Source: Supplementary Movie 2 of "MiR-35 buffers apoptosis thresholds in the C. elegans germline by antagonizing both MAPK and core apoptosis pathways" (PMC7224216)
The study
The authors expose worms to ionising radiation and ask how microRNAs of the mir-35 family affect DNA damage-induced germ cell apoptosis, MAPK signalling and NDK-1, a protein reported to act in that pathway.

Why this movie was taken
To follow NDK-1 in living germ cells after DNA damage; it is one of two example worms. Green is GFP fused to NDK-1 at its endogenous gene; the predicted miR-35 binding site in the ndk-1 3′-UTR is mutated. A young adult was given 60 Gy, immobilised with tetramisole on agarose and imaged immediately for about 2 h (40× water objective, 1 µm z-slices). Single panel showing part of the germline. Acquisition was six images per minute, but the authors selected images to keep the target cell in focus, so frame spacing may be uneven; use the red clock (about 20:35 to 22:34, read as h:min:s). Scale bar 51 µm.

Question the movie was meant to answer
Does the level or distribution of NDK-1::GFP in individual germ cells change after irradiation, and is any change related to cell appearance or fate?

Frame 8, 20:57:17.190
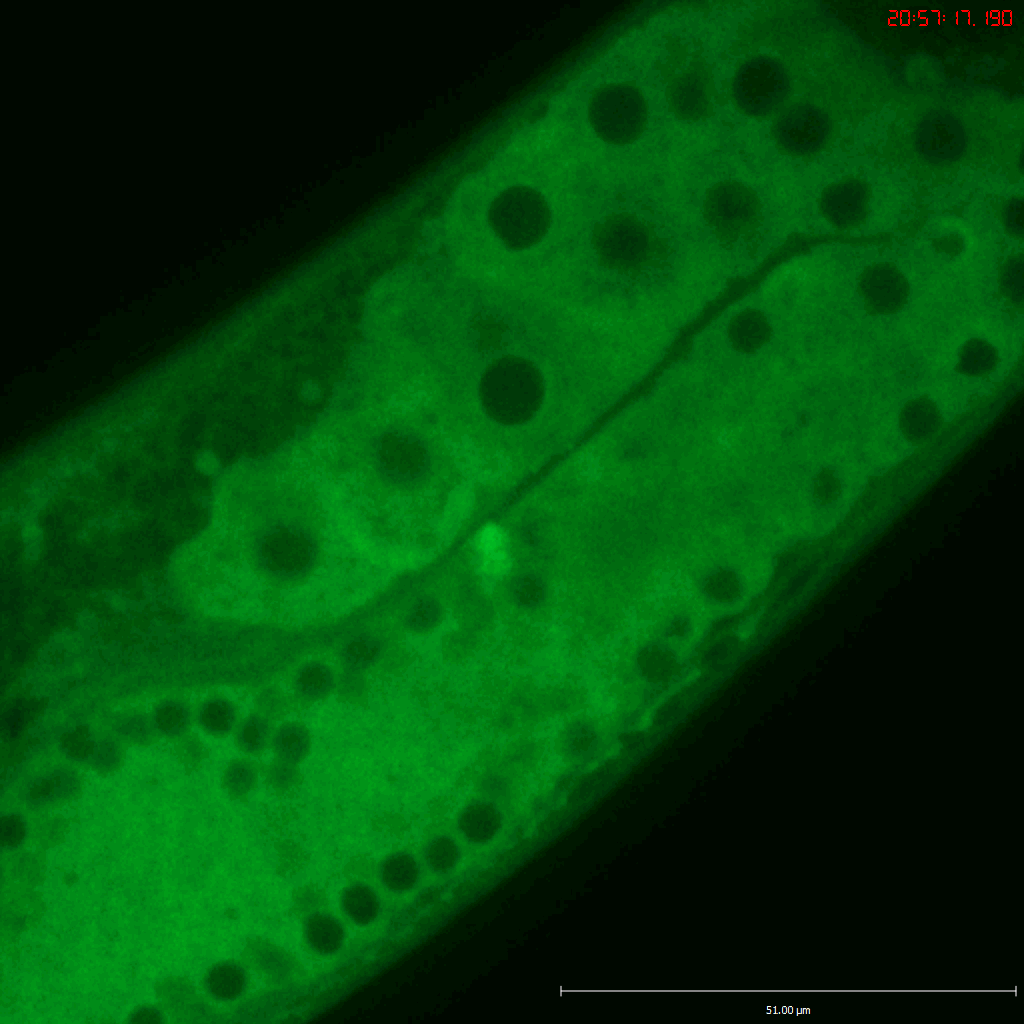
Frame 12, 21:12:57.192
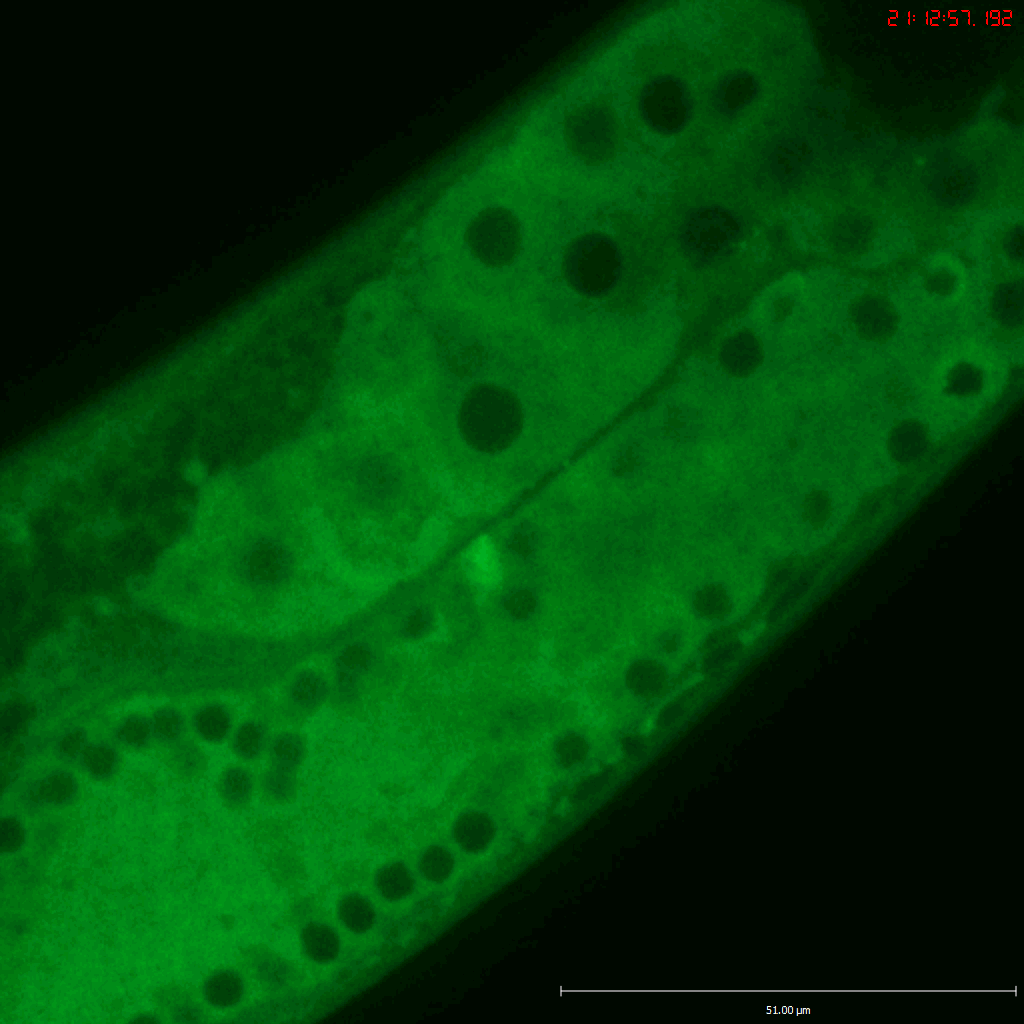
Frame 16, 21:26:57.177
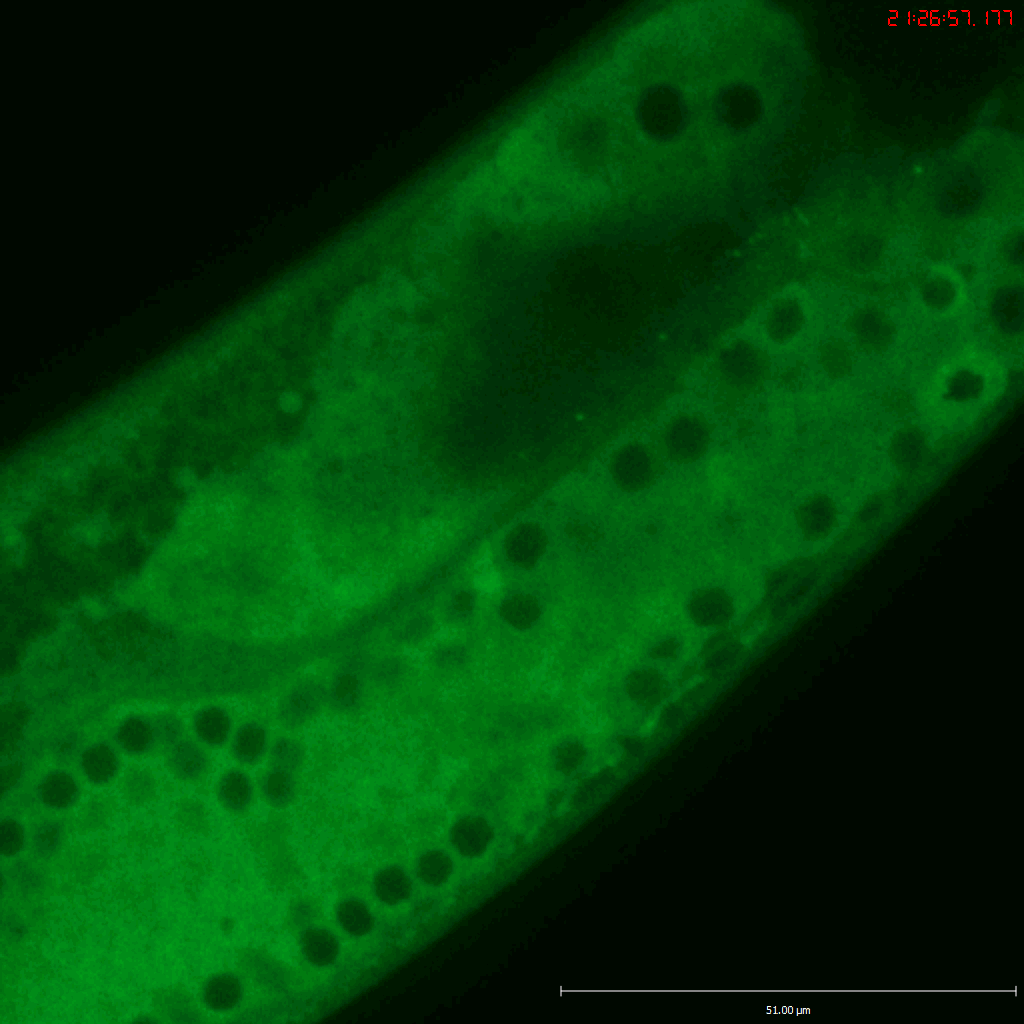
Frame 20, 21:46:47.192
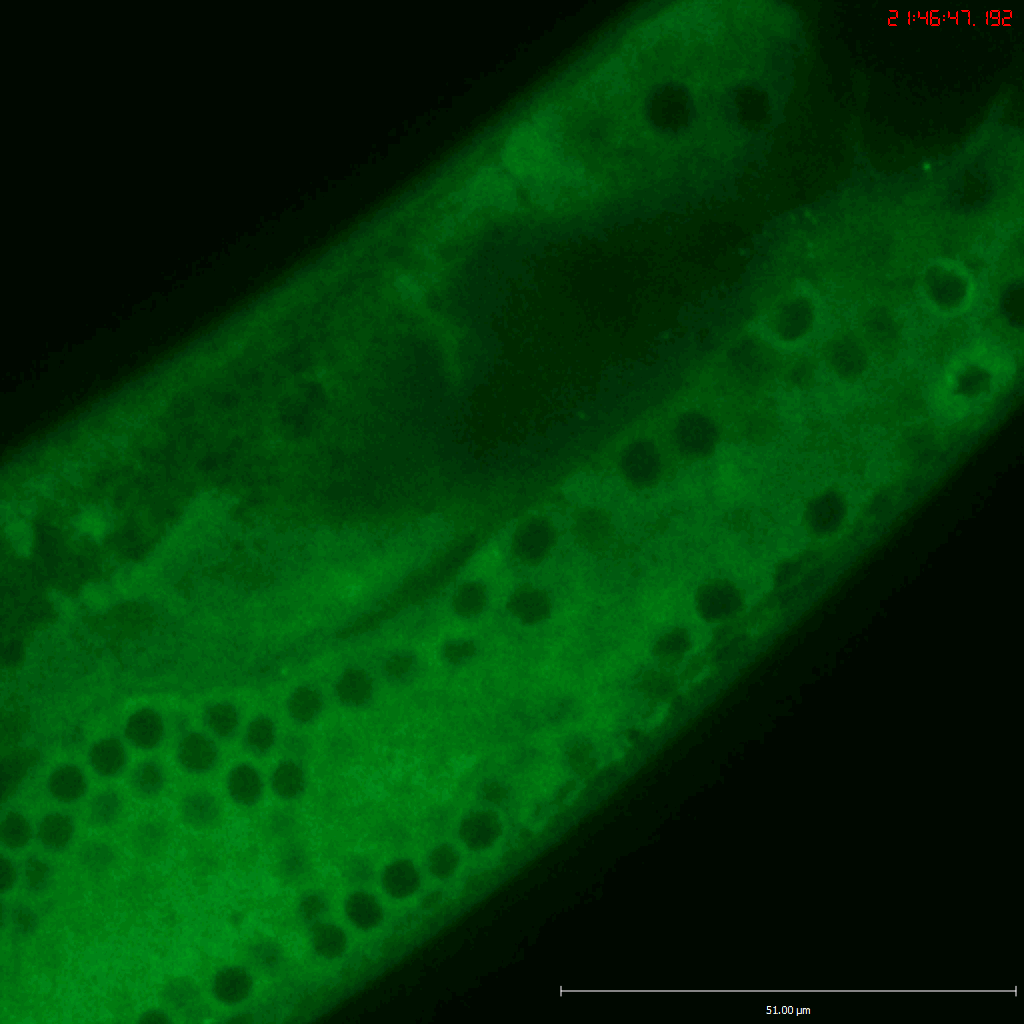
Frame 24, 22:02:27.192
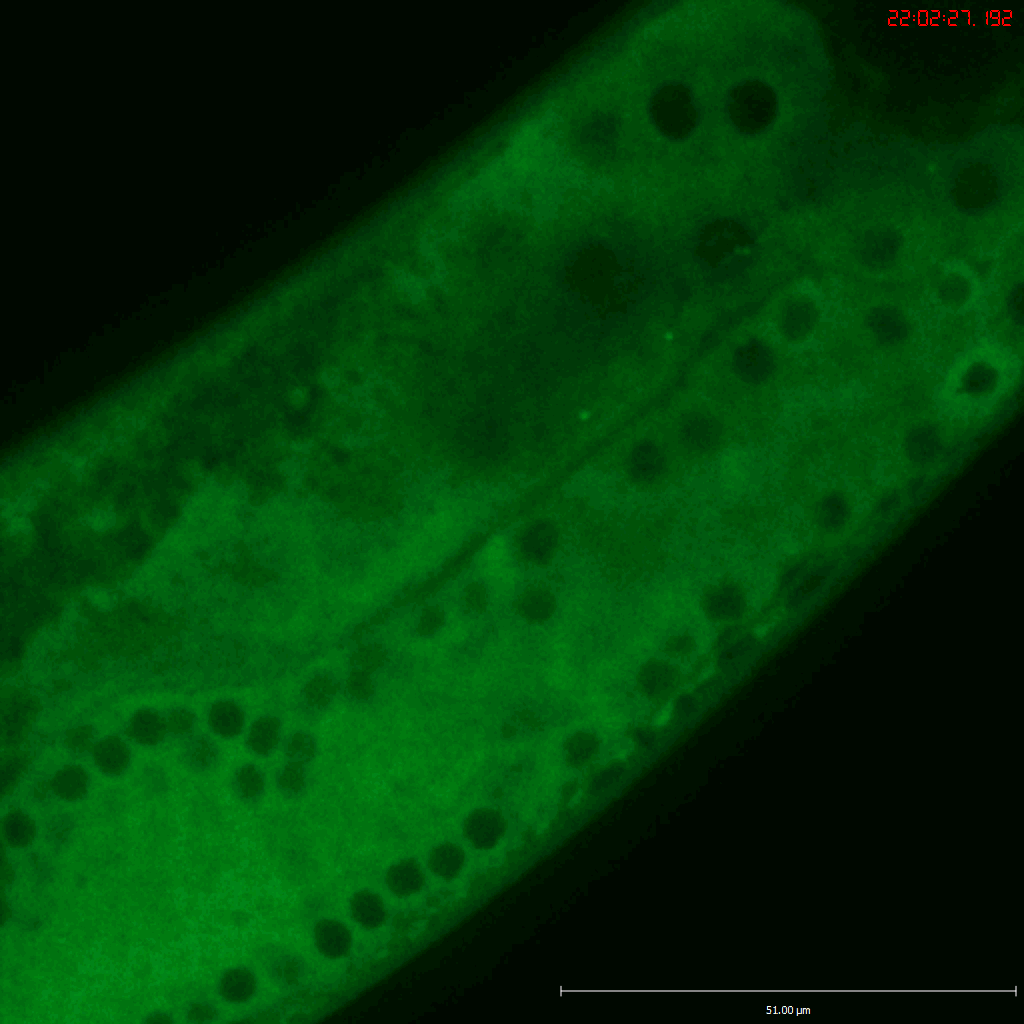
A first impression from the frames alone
NDK-1 halo rises once, then stalls with a shrunken nucleus and no corpse. Frames: NDK-1::GFP around this nucleus is barely raised at 20:57, forms a clear halo by 21:12-21:26, and stays to 22:34, while the nucleus narrows and then stops shrinking. The halo grew while the focal plane was drifting (the oocyte limb darkens from about 21:17). It stays strong at 22:10, when oocyte nuclei and the limb boundary are back in view, so focus alone is a poor explanation. Known from other work: dying germ cells close their rachis bridge before a corpse appears. Inference: this may be a long, possibly reversible sealed state before commitment, in which a MAPK-supporting protein is retained or concentrated. NDK-1 could be an early mark of closure rather than of death.

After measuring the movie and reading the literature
One germ cell's NDK-1 halo rises, then holds
In one irradiated worm, one germ cell near the gonad bend gained a bright halo of the protein NDK-1 over about half an hour and kept it for about another hour with no visible death, while its nucleus looked smaller; this is compatible with the known slow end phase of ordinary germ cell death and does not show a reversible pause.

Germ cells in the worm gonad share cytoplasm with a core, the rachis, and many die near the bend. The source paper reports that NDK-1::GFP brightens around a nucleus minutes before death. The claim here concerns one cell in one worm. Whether it sealed off, died, or responded to radiation is untested: no membrane, corpse, inert-protein or unirradiated movie exists.

The halo is real. Followed through all 30 frames, it goes from 1.07-1.12 times the rachis to 1.32 by 21:25, peaks near 1.36 and is 1.30 at 22:34. None of 14 tracked neighbours ends above 1.02. Raw signal rises while rachis and distal germline fade, and the ratio survives the refocusing at 22:10, so neither bleaching nor focus explains it. The gain is modest, about 14% against distal germline, and the in-plane excess drops about 27% late in the movie.

The smaller nucleus is less secure. Its section falls 31% and then holds, but 1 of 14 neighbours without a halo loses 34% and others change either way, so focal depth may contribute. No rounding or break-up is seen, but without DIC a corpse could not be scored.

Sealing is a reasonable inference: the bright area is cell-sized and its edge is steady. A reversible stall is not supported. PMC6053125 shows that dying germ cells shrink through an open channel, close, then compact nucleus and cytoplasm slowly, with at least 80 min from PGL-1 loss to refractility. PMC11376560 gives a shorter 30-45 min from full constriction to corpse, which counts against a simple fit and leaves room for a stall caused by imaging. No recovery is seen. Retention plus a volume loss of about 13% would explain the rise without new NDK-1; synthesis is not excluded.

Movie 1 also shows haloes, around two adjacent nuclei in a body that rounds up. There the raw halo falls rather than rises, and the clock spans only 8.15 min, so it cannot test the plateau. GFP-high cells also occur at 0 Gy in Fig. 3f.

The paper describes the halo but not its persistence. It quotes 8.15 min for Movie 2, which matches the span of the file labelled Movie 1; numbering may be swapped. What is left as new is narrow: in one cell the halo lasted over an hour without visible death, so "minutes before death" need not hold for every haloed cell. The deciding experiment is an inert cytoplasmic protein with a ring-channel marker, followed to corpse formation.

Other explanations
1. True NDK-1 synthesis or recruitment, as the paper proposes (about 15%). For: raw halo rises despite bleaching. Against: only 14%, no inert control.
2. Cell stalled by 2 h of imaging and immobilisation or by 60 Gy (about 10%). For: plateau exceeds the 30-45 min of PMC11376560. Against: nothing specific.
3. Long reversible pre-commitment state (about 7%). For: plateau, no visible corpse. Against: within the at least 80 min of PMC6053125; 0 recoveries seen.
4. A living cell with higher NDK-1, not sealing or dying, whose nucleus looks smaller through focal depth (about 8%). For: 1 of 14 halo-less neighbours shows the same section loss.
5. Focus or bleaching artefact for the halo itself (about 3%). Against: refocus test, raw rise, 0 of 14 neighbours.
6. NDK-1 in an engulfing sheath cell (about 2%). PMC3962447 saw NDK-1::GFP there. Against: the signal is several um wide and reaches the nuclear edge.
Radiation: untested here. Fig. 3f shows roughly 4-6 GFP-high cells per arm at 0 Gy and more at 60 Gy, so this single cell could be either.

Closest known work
Nearest: PMC6053125 (opened). Same: dying germ cells shrink, close, then slowly compact cytoplasm and nucleus, with at least 80 min from PGL-1 loss to refractility. Different: no NDK-1, no irradiation in the passages read.
PMC7224216 (source, opened): same halo, but said to come minutes before death.
PMC11376560 (opened): constriction complete 30-45 min before corpse, shrinkage 1-2 h before; no NDK-1.
PMC8548275 (opened): shrinking precedes apoptosis and occurs in ced-3(RNAi); no NDK-1.
PMC12889803 (opened): CED-3 accumulates in some late corpses with or without radiation; EGL-1 hyperaccumulates in some.
PMC3962447 (opened): NDK-1::GFP in sheath cells around dying cells.
Left as new: in one cell, an NDK-1::GFP halo lasting over an hour with no visible death.

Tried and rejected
- Bleaching or focus as sole cause of the halo: rejected.
- Nuclear shrinkage as specific to the target: not upheld, 1 of 14 neighbours equals it. Earlier neighbour tracking had merged objects; repeated with a local threshold, still noisy.
- Two other haloed cells (bend 1.07 to 1.25, limb 1.05 to 1.23) vary with focal plane and are not counted as repeats.
- The 1.30-1.35 object in frames 25 and 30 is a reference-zone error.
- Movie 1 ratio (1.45 to 3.1) comes from the germline dimming or leaving focus; its raw halo falls 165 to 94-115, which is against an NDK-1 rise there.
- Median intensities were quantised; replaced by means.
- Searches for an inert-reporter halo and for germ cell recovery gave no direct match.

